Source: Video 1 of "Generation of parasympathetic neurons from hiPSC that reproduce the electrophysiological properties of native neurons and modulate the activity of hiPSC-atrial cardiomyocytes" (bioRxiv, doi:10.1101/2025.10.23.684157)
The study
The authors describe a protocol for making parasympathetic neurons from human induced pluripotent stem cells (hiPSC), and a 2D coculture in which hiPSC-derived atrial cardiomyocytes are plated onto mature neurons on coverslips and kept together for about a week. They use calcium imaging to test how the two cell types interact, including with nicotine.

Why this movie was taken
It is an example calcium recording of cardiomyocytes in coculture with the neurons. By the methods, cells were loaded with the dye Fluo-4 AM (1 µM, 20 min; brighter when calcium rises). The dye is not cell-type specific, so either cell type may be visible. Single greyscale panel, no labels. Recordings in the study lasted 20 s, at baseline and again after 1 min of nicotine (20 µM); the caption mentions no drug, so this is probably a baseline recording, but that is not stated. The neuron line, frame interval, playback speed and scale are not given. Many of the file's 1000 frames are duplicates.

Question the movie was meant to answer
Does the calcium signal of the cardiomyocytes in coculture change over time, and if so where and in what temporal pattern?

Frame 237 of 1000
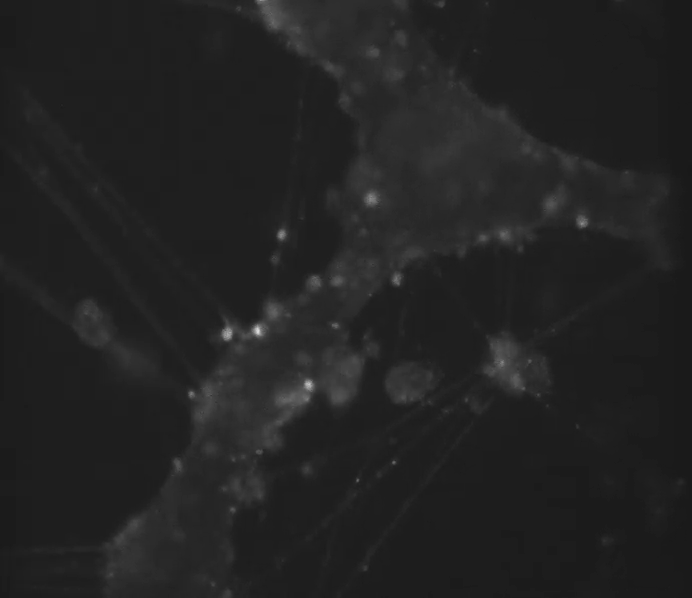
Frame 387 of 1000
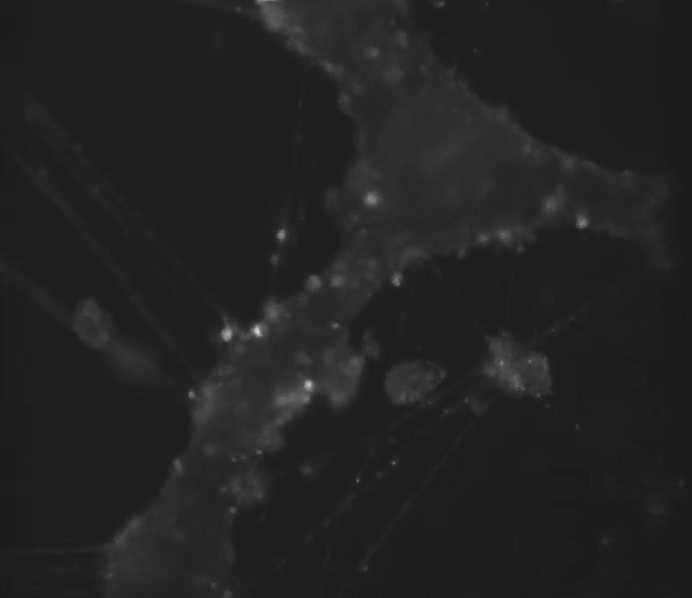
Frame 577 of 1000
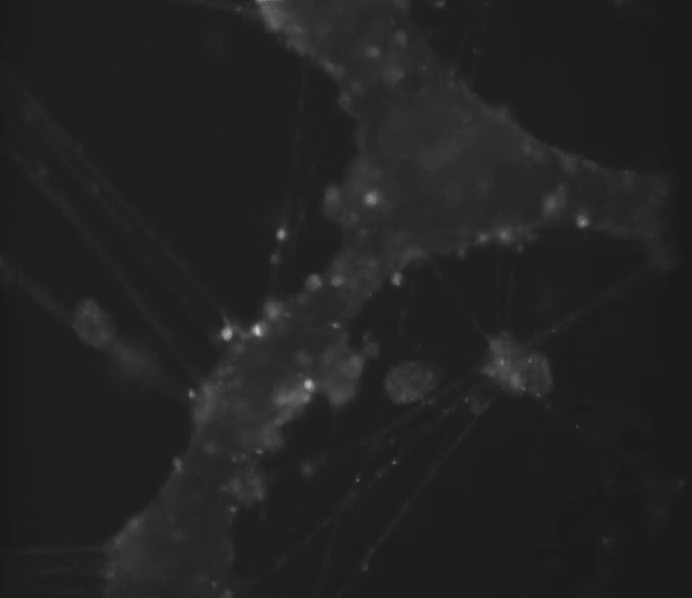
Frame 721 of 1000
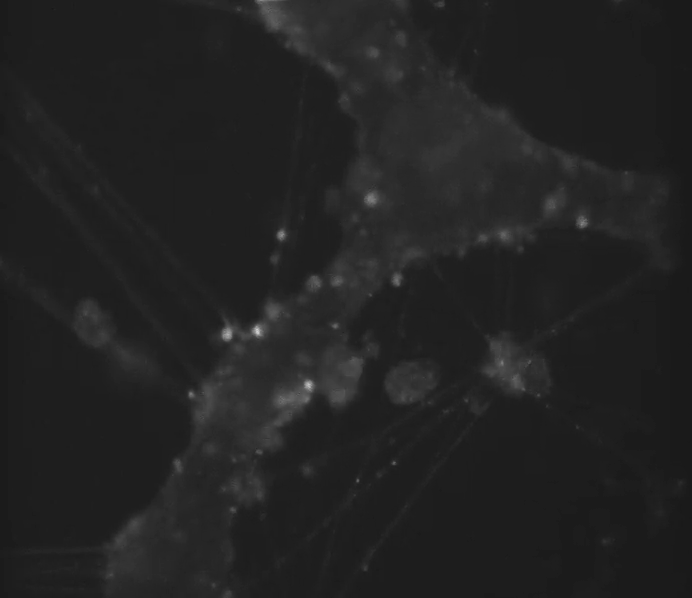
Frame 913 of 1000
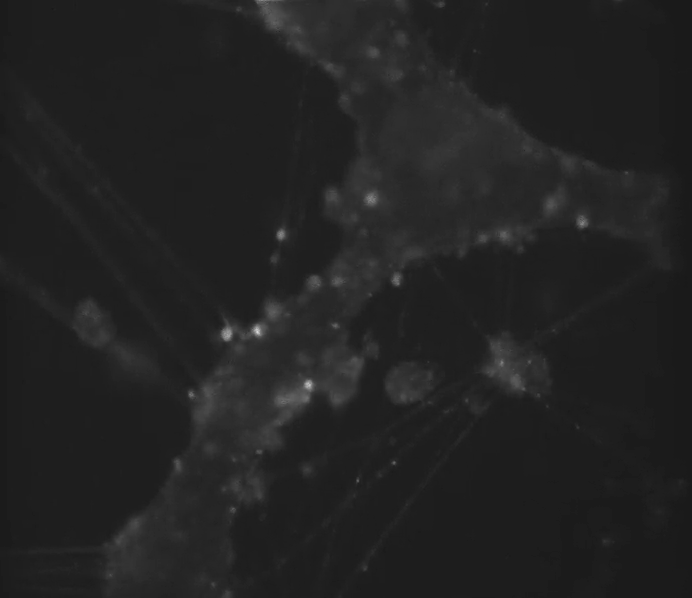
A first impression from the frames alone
Three apparently independent pacemakers slow slightly together. The notes place lobe/second-site matches near frames 188, 566 and 954, with eight lobe cycles and seven second-site cycles per stretch. The first stretch is about 378 frames and the second about 388. Both sites would therefore have lengthened their cycles by roughly 2-3% while keeping their ratio. The kymograph of the cluster's outer half suggests the same direction: six cycles take roughly 370 frames early (about 186 to 556) and roughly 377 later (about 556 to 933). Separate pacemakers need not drift together, so a shared cause is possible: cooling, light exposure, calcium buffering by the dye, or a diffusible or neuronal signal such as acetylcholine. A non-uniform time base is a serious rival because the file contains many duplicate frames. The change is small and was read by eye.

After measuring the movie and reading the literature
Apparent shared slowing may be ordinary beat wander
In one short calcium movie, three of three heart-cell patches beating at different rates took about 1-3% longer per beat in its second part, but over the whole recording none of the three showed a significant slowing, so ordinary rhythm wander is the likeliest, though unproven, cause.

Missing first: this is one movie with three usable sites, no replicate, no neuron-free control and no timestamps. What is seen is timing; every cause below is inferred.

Atrial cardiomyocytes made from stem cells beat on their own, and here several patches beat side by side at different rates. The first reader noticed that three seemed to slow together by 2-3% and suspected a shared influence.

The rhythms are clear: mean cycles of 47.75, 54.91 and 62.42 frames, unaffected by how each region is drawn. In the reader's two stretches 3 of 3 sites do lengthen, by 1.2, 3.1 and 2.0%, and 20 of 21 late beats are longer than their site's early median. The direction was read correctly. The 'common' interval was not exact, since the middle match is 3.3 frames off.

Over the whole record, however, 0 of 3 sites has a significant trend, and the joint estimate is +2.2 +/- 1.2% per 1000 frames, p=0.083. The chosen windows omit long early cycles at two sites. Fixed in advance they would give p=0.008; allowing for other windows, 0.094. Published clusters show similar scatter and slowly wandering intervals. With such 1/f wander built in, p is 0.126 for the windows and 0.38 for the trend.

Several measurements go against this null reading. The test finds a 2% shared slowing less than half the time. Slow deviations are correlated across sites (mean 0.59; p=0.020 to 0.063 depending on the noise assumed), though this disappears once curvature is removed. Successive beats here show almost no correlation, so the 1/f assumption may be too generous. Calcium decay also lengthened, partly resetting where the video refreshes near frame 500; I do not use it either way.

I therefore put ordinary wander at about 55%, not higher. A weak common effect of light, dye or cooling is the main rival (25%), then a gently uneven time base (12%): no stalls were found in 318 decay steps, but a gradual stretch would escape. Nothing measured points to acetylcholine in particular.

The paper counts peaks in 20 s; the text passages, supplement hits and Fig. 5 show no analysis of drift within a recording. Beat-rate variability itself is already known; only a shared wander between separate clusters would be new, and it is not established. Timestamped recordings of several minutes, with logged temperature, varied light, atropine and neuron-free cultures, would settle it.

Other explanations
1) Real weak shared slowing from light, dye or cooling (about 25%). FOR: pooled +1.69 +/- 0.66% in windows; limited power at 2%; hiPSC-CM rate depends on temperature (PMC10098744); dyes can be phototoxic (PMC9332902). AGAINST: no significant whole-record trend; slow start of second site and cluster. Untested: the passages found give no temperature or light dose for the Fluo-4 imaging.
2) Non-uniform time base (about 12%). FOR: the three lengthenings are statistically compatible with one common stretch (p=0.55), and slow phase deviations correlate. AGAINST: 0 stalled steps in 318 decay samples and 1 oversized, so no gross hold or skip there. A gradual 2% stretch needs timestamps.
3) Neuronal or acetylcholine signal (about 5%). FOR: nicotine slows coculture ROIs in this paper (Fig. 5) and cardiomyocytes in PMC7289887. AGAINST: nothing seen here identifies it; no drug is mentioned; no blocker or neuron-free movie.
4) Coupling between pacemakers (about 3%). Three distinct mean periods persist, so they are not 1:1 locked; weak coupling is untested.
Compression: the picture is refreshed near frame 501, but 30, 50 and 70% rise times give similar trends, so it is unlikely to make the interval change.

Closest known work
Nearest: PMC6773847 (opened, passages): beat-rate variability in hiPSC and hESC clusters; same size of interval scatter, but no neurons and no cross-cluster comparison. PMC6403385 (opened, passages): long-range-correlated intervals in hiPSC-CM aggregates, i.e. slow wander. What would be left as new is only that separate clusters wander together, which is not established here. PMC10098744 (opened, passages): rate rises with temperature. PMC7289887 (opened, passages): nicotine-stimulated parasympathetic-like neurons slow cardiomyocytes; evoked, not spontaneous. PMC9332902 (opened, passages): states that dyes may be phototoxic; no shared slowing in the passages read. PMC8178324 (not opened, abstract opening only): synchronisation within clusters in contact.

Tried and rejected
Slower calcium decay as independent support: the 70-30% decay time lengthened 8-12% (p 0.002, 0.048, 0.113 for lobe, second site, cluster). It rises within both halves and falls back near frame 500, where the picture is refreshed. A sawtooth fits better at the second site (r2 0.53 v 0.22), but not at the lobe (0.39 v 0.42) or cluster (0.14 v 0.17). So compression probably contributes, but real slowing of decay is not excluded; it is unusable as evidence either way. Stage drift: within 0.3 px in sampled frames. Region choice: sub-regions agree. Oval cell (4 events) and far corner (5) are too irregular to test. Fig. 5 spacing: read by eye only.

